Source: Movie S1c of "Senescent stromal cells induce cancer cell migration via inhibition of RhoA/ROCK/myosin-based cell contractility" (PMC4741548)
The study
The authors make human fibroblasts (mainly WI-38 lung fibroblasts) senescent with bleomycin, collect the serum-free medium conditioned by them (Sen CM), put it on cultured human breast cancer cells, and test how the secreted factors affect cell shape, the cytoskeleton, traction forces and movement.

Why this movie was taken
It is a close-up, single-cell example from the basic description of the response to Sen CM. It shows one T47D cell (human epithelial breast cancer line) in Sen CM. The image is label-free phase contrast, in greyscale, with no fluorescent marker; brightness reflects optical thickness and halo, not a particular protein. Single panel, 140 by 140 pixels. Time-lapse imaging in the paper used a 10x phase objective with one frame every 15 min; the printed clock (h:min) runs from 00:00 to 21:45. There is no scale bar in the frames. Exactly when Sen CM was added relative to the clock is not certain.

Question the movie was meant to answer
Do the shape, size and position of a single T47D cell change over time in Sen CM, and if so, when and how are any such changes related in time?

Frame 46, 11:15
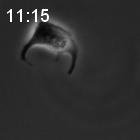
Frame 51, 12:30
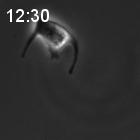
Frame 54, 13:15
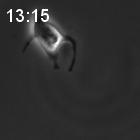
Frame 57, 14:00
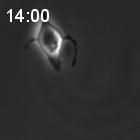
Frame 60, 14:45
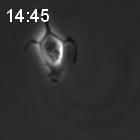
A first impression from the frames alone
The front advances faster over ground the cell had occupied and slows on reaching the old margin. The tip of the new process covers most of the vacated ground between about 12:30 and 14:45, then slows from about 14:45 to 16:00, as it regains and crosses the old lower margin. By eye, later tip advance is two to three times slower. It also heads toward the old lower corner, where a knob and spike kept reappearing between 03:45 and 04:30. Work on other migrating cells reports that cells can prefer substrate they have already modified with matrix or adhesive remnants. A footprint memory is my inference; rear tethers resisting the pull could equally slow the front.

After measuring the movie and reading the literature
Cell front slows, but not at its old edge
In one cancer cell, the new front that grew after collapse moved in bursts and stalled about 8 micrometres beyond the cell's old edge rather than at it, so this movie gives no good evidence that the cell sensed ground it had covered before.

Tests that are missing or came out against a claim come first. The footprint idea needs several fronts regrowing over vacated ground and crossing an old edge; I could measure one, in one cell. It also needs matrix staining, a conditioned substrate or tether cutting, which no movie offers. My own first alternative, that the foot extends and then pulls the body, needs a consistent lag; the lag test did not establish it (body 3 frames later, 95% 0-6; 38% of shifted traces correlate as well).

What is seen: after about ten hours a spread T47D cell collapses upward, leaving tethers and bare ground. A small foot grows back across it. I read its tip on every frame and compared it with an automatic halo edge and the body centroid. The reader's average contrast is there: 8.0 px/h up to the old margin, 2.9 px/h after it. The dark tip also dips just after crossing. But the contrast is not specific to the edge: cutting the track at any even frame from 58 to 72 gives a ratio of 1.9-3.4, largest at frame 66. The foot nearly stopped for 1.5 h inside the footprint, then surged, crossed at about 14:45, and covered the next 12 px at 6.5 px/h. Its clear stall begins at about 16:15, some 8 um past the margin. The interval for that point just touches the farthest earlier spike, which I count for the reader. The early dip is nearly absent in the halo edge, because halo hides the foot then.

Body and foot slow together while the body moves sideways, and both later advance on ground never occupied. The paper plots bursts of speed for this same cell (Fig 1e).

Other movies give only related evidence. In s003, 2 of 2 cells pass their old outline, but on the side that had not retracted, so this does not repeat the test. One of them, after an earlier collapse, refilled about two thirds of its outline while 37-40% of its new area lay outside it. In s008, one cell shows speed changes of similar kind without a collapse, and was slower while taking no new ground.

Footprint guidance is well shown in other epithelial cells, with reversal at the edge and conditioned substrates (PMC8257581). Here the cell crosses. I keep one narrow claim, for this 1 cell: the front's main slowing does not line up with its old edge. Bursty movement describes it; its cause is untested.

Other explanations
1. Footprint memory (about 7%). For: inside/outside ratio; crossing near the old spike; the farthest old spike lies at the lower limit of the break interval. Against: stall inside; fast first 12 px outside; later advance outside. In s003 one cell after its first collapse refilled 64-65% of its former outline, and 37-40% of its new area lay outside it at the two usable thresholds, so it did not simply refill its footprint. In s008 the lull f70-84, with almost no new ground taken (66, 4, 0 px per 5 frames), had low displacement (2.7-5.3 px/h), slower than f40-63 on new ground (5.6-11.7); this is opposite to faster on old ground, but again one cell.
2. Rear tethers resist (about 15%). For: strands present during the stall. Against: body fastest with strands attached (f60-66). Not tested; needs cutting.
3. Halo or reading error (about 8% for the whole stall). Likely part of the f60-65 dip; it does not explain f66-80, where the foot is sharp.

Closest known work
PMC8257581 (opened): MDCK, Caco2 and RPE1 cells leave footprints, run within visited ground, reverse at its edge with overshoot, and go faster on conditioned substrate. Same idea as the first reader's; differs in having many cells, reversal and conditioned-substrate controls, while this cell crosses and goes on.
PMC7490296 (opened): neurons alternate leading-process extension and body movement; resembles the order by eye here, but my lag test does not establish that order.
PMC4741548 (opened): the source, with speed bursts of this cell.
PMC11790904 (search opening only): neuron body movement after process extension.
Left as new: nothing established.

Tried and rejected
My first report's extension-then-pull story was demoted after the lag test. Its use of s003 as a direct counter-test was too strong: those fronts start at the outline, on the side that did not retract, so they have no inside speed to compare; top-edge speeds 1.45, 0.84, 1.06 px/frame up to 32 px out, then 0.15, meaning that cell also slows, but far from its edge. Its 're-spread over much of its old disc' is now 64-65% refilled, with threshold 1.3 under-segmenting the old outline and not used.
Also dropped: automatic dark-tip tracking (caught tethers), ripple-spoiled frame-40 outline, halo edge at f86-88 (partly interpolated), a script with a syntax error. The s003 frame interval is not stated. s002 shows no collapse in frames viewed; s017 cell is already elongated. Tests not possible here: cutting tethers, staining matrix, conditioned substrate.

